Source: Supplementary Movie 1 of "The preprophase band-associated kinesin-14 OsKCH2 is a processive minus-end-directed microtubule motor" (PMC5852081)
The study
The authors purify pieces of OsKCH2, a plant kinesin with an N-terminal actin-binding (calponin homology) domain and a central microtubule-binding motor domain, and test by TIRF microscopy how they behave with microtubules and actin filaments.

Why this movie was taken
It is an in vitro assay with purified proteins; there are no cells. Polarity-marked microtubules (green, Alexa 488) are fixed to the coverslip. Unlabelled OsKCH2(1-767), which lacks only the C terminus, was added and the unbound motor washed out; then actin filaments (red, rhodamine) were added and the unbound ones washed out. The final buffer contains 1 mM ATP. The motor itself is not visible. The white arrowhead marks the microtubule plus end. Single panel; the methods give 1 frame per 5 s; the printed clock (min:sec) reads 00:00 in the first frame and 02:00 in the last usable one. Scale bar 5 µm.

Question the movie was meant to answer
What, if anything, do actin filaments do on a microtubule carrying OsKCH2(1-767) when ATP is present?

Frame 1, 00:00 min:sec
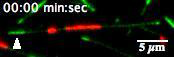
This is a reconstituted link between the two cytoskeletal systems. A microtubule fixed to the glass is the track, actin filaments are potential cargo, and unlabelled OsKCH2(1-767) is the presumed bridge, its calponin homology domain holding actin while its motor domain binds the microtubule. Most kinesin-14s use ATP hydrolysis to step toward the minus end, and many need to work in teams to move far. In plant cells, KCH kinesins are thought to couple actin to microtubules, for instance during nuclear positioning (PMC4451249).

At time zero, two actin pieces lie along the dim shaft of a roughly 25 µm microtubule: a compact one about 1.5 µm long, nearer the brightly labelled plus end, and one about 5.5 µm long on its minus-end side. The longer filament follows the microtubule axis and has stayed on through the wash, as expected if several motors hold it along its length, although the motors are invisible and this frame has no motor-free control. About 9 µm of track seems open ahead, but its far part carries a second short bright segment and a dim branch, so another microtubule may overlap it there. More actin lies on a neighbouring microtubule at the edge of view, close to the plus end.

A single frame cannot show motion. With 1 mM ATP, active motors should carry actin away from the plus end; passive tethers would leave it in place or let it diffuse both ways, and weak binding would let it detach.

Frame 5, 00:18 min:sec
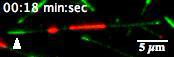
OsKCH2(1-767) is now most likely transporting the longer actin filament along the microtubule, walking toward the minus end while its calponin homology domain holds the cargo. The filament shifts about 0.7 µm away from the marked plus end in 18 s (its ends by 0.55 and 0.9 µm), roughly 40 nm/s. It keeps its length of about 5.5 µm within error, so it is sliding as a unit rather than growing at one end. The leading end advances without visible reversals, and the filament stays along the track. This favours directed motor stepping over diffusion on passive tethers, though the displacement is still short. Several motors probably share this load, but their number cannot be seen.

The compact actin piece moves at most 0.1-0.2 µm, so the gap between the two widens. Its lag also argues against stage drift or flow. It may be held by fewer active motors or be partly stuck to the glass.

Two other actin pieces behave differently. On the neighbouring microtubule near the plus end, the actin's visible end retreats about 0.3 µm away from that microtubule's bright end, possibly the same transport on a second track. Near the dim branch at the far end, a short piece swings to a new angle at 00:09 without travelling, as expected for actin held at one point.

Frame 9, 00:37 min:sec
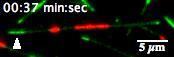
OsKCH2(1-767) continues to carry the longer actin filament toward the minus end, and the steady motion strengthens the case for motor-driven transport. The filament advances another 0.6 µm or so in 19 s, roughly 35 nm/s, without a visible reversal or detachment. Its length stays near 5.5 µm and it remains aligned with the track. Diffusion on passive tethers would be unlikely to repeat a similar displacement in the same direction. Probably several motors share the filament, so that as some let go of the microtubule others keep hold.

The compact actin piece now creeps the same way, its centre moving only about 0.3 µm while the fixed microtubules stay put, so it is probably not wholly stuck to the glass. Fewer working motors or partial adhesion could explain why it is slower. The actin on the neighbouring microtubule also retreats by a further 0.2-0.3 µm from that microtubule's bright end. It runs in a different direction from the longer filament, so drift cannot explain both, although the role of ATP would need an ATP-free control.

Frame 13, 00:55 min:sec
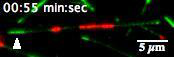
OsKCH2(1-767) probably keeps walking the longer actin filament toward the minus end without slowing. The filament advances about another 0.8 µm in 18 s, so over 55 s it has travelled roughly 2.2 µm in one direction at about 40 nm/s. If each step is about 8 nm, as in other kinesins, that equals some five steps per second. Its length is unchanged within error; the sharper trailing edge is a compression effect, not filament loss.

At 00:46 the longer filament dims to about half while the compact piece stays bright, then recovers by 00:55, still on the track and farther along. It may briefly have lifted from the thinly lit layer at the glass without losing its motors, though an image-coding fault is possible.

Steady speed suggests that the number of working motors is not limiting. Motors already bound to the microtubule ahead may catch actin as it arrives, replacing any left behind. Actin polarity is unmarked, but the motor's preference on the microtubule is enough to set direction.

The compact actin piece creeps only about 0.2 µm the same way. The actin on the neighbouring microtubule retreats another 0.3 µm from its bright end, while the short piece near the far branch flips upright in a single frame and back, with no net travel.

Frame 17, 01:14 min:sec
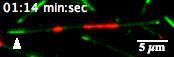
OsKCH2(1-767) probably keeps hauling the longer actin filament toward the minus end, which advances another 0.6-0.7 µm in 19 s. Total travel is now nearly 3 µm in 74 s, still near 40 nm/s, and the filament remains aligned, intact and about 5.5 µm long. Its leading end draws level with a small fluorescent spot about 1 µm beside the track without stalling, so the spot is no obvious obstacle.

At an assumed 8 nm per step, this distance equals several hundred steps without losing the cargo. A motor team could achieve that even if each member releases often, but individually processive dimers would also fit. With the motors unlabelled, this movie cannot distinguish these cases.

The compact actin piece advances about 0.25 µm, bringing its total to about 0.9 µm. This sustained one-way creep weakens the idea that it is firmly stuck and suggests slower motor-driven transport, with drag from partial adhesion still possible.

The actin on the neighbouring microtubule has now almost left the view. Its visible end has retreated steadily, about 1.1 µm in 74 s (15 nm/s), away from that microtubule's bright and presumably plus end. That is probably a second track showing the same minus-end-directed transport, slower than on the first.

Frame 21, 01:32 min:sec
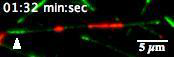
OsKCH2(1-767) probably still carries the longer actin filament toward the minus end at an unchanged pace. Both filament ends advance about 0.8 µm in 18 s, a little over 40 nm/s, bringing the total to about 3.6 µm, with its length still near 5.5 µm. Roughly 6 µm of apparent track remains ahead.

The compact piece moves only about 0.2 µm. Its small, uneven advance fits few engaged motors working against drag or partial adhesion.

The actin that was leaving along the neighbouring microtubule, or another filament beside it, now bends across to the plus-end tip of this microtubule. It touches the tip by 01:23 and is still there, but no farther along, as 01:32 begins. Because the actin on that neighbour had been moving out of view, motor delivery toward this tip is unlikely; a loose, perhaps trailing, end has more probably swung across. Motors near the plus end could capture it, but contact alone does not show binding; sustained movement along the track would.

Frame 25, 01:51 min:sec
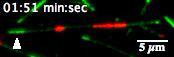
OsKCH2(1-767) most likely keeps walking the longer actin filament toward the minus end. The leading end advances another 0.5 µm in 19 s, roughly 30 nm/s, with no visible reversal; the trailing part dims for several frames, so that end is hard to place. Total travel of the leading end is now about 4.2 µm in 111 s, and the filament remains aligned on the track. About 5 µm of apparent track lies ahead, so this movie is unlikely to show what happens when the motors reach the minus end. The compact piece creeps only about 0.1 µm the same way, consistent with the weaker drive or extra drag proposed earlier.

The actin that had touched the plus-end tip lets go before the clock leaves 01:32, leaving only a faint trace at the edge of view. It withdrew about 1 µm within a single frame interval of about 5 s, several times faster than the transport seen here, which favours a loose end swinging away over motor-driven movement. Motors near the plus end evidently did not hold it stably, so brief contact does not ensure capture.

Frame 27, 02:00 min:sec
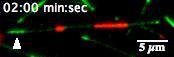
OsKCH2(1-767) most likely still carries the longer actin filament toward the minus end. The leading end gains only about 0.2-0.3 µm in 9 s, which looks slower than before, but the shortfall is too close to measurement error to call a pause. Over two minutes the filament has travelled about 4.4 µm, averaging 37 nm/s, with no visible reversal or detachment and little change in length. About 5 µm of apparent track remains, so its fate at the minus end stays unknown.

The compact piece barely moves, in keeping with its slow, uneven creep. Diffuse actin signal near the plus end strengthens again without reaching the tip, which fits a loosely held filament fluctuating nearby.

The movie thus supports sustained minus-end-directed actin transport, and the missing C terminus is evidently not needed for it. Showing that ATP and the motor drive it, and how many motors share the load, needs controls and labelled motors.

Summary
OsKCH2(1-767) most likely links the two filament systems: its calponin homology domain holds actin while its motor domain steps along the fixed microtubule. At 00:00, a roughly 5.5 µm actin filament and a compact actin piece already lie on the track. By 00:37 the longer filament has clearly slid away from the marked plus end, and it continues through 01:14 and 01:32 to 02:00. Its two ends give about 4.3-4.6 µm of travel, at 36-39 nm/s. It stays aligned, with no visible reversal or detachment, even when it dims briefly at 00:46. Its apparent length falls only slightly, within what edge blur or dimming could explain, so it slides as a unit. The compact piece creeps the same way, only about 1.2 µm in two minutes (about 10 nm/s). On a neighbouring microtubule, more actin recedes about 1.1 µm from the bright end by 01:14 and leaves view. From 01:23 to 01:32 actin from that side touches the plus-end tip, then lets go within about 5 s without being carried along. The longer filament still has about 5 µm of apparent track ahead at the end, although another microtubule may overlap that stretch.

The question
Actin filaments move along the microtubule toward its minus end, and the longer one does so continuously. The movie answers this clearly for that filament: 00:00, 00:37, 01:14, 01:32 and 02:00 show successive advances away from the marked plus end, while the microtubules stay put. The compact piece, and the actin leaving along the neighbouring microtubule, support the same direction less strongly. The cause is answered only partly. Directed motion at steady speed fits stepping by OsKCH2(1-767) better than diffusion or drift, but the motor is invisible and there is no motor-free or ATP-free control here. The movie cannot say how many motors carry each filament, and one clearly transported filament is a small sample.

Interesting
First, two actin pieces on one track move at about 37 and 10 nm/s. The longer one may engage more motors, or the compact one may stick to the glass or be a bundled clump. I am confident of the difference but not the cause. Speed against actin length, at several motor densities and with stronger surface blocking, would test this.

Second, the longer filament is slower than single motors. In the same study's Movie 3, single GFP-OsKCH2(289-767) molecules, which lack the actin-binding part, run from the plus end at about 60-200 nm/s, the longest run near 110 nm/s. In Movie 2, surface-bound motors of that construct glide a microtubule at about 32 nm/s, close to the actin speed. So teams may hinder one another, or holding actin may slow each motor; individual processivity could still contribute. This is a guess from different constructs and few tracks. Labelled OsKCH2(1-767), with and without actin, would test it.

Third, actin touching the plus-end tip at 01:23-01:32 was not captured. Sparse motors there, possibly depleted by walking away, or too brief a contact could explain this. Confidence is low, as this is one event at the edge of view. Mapping labelled motors along the track while counting actin landings would test it.

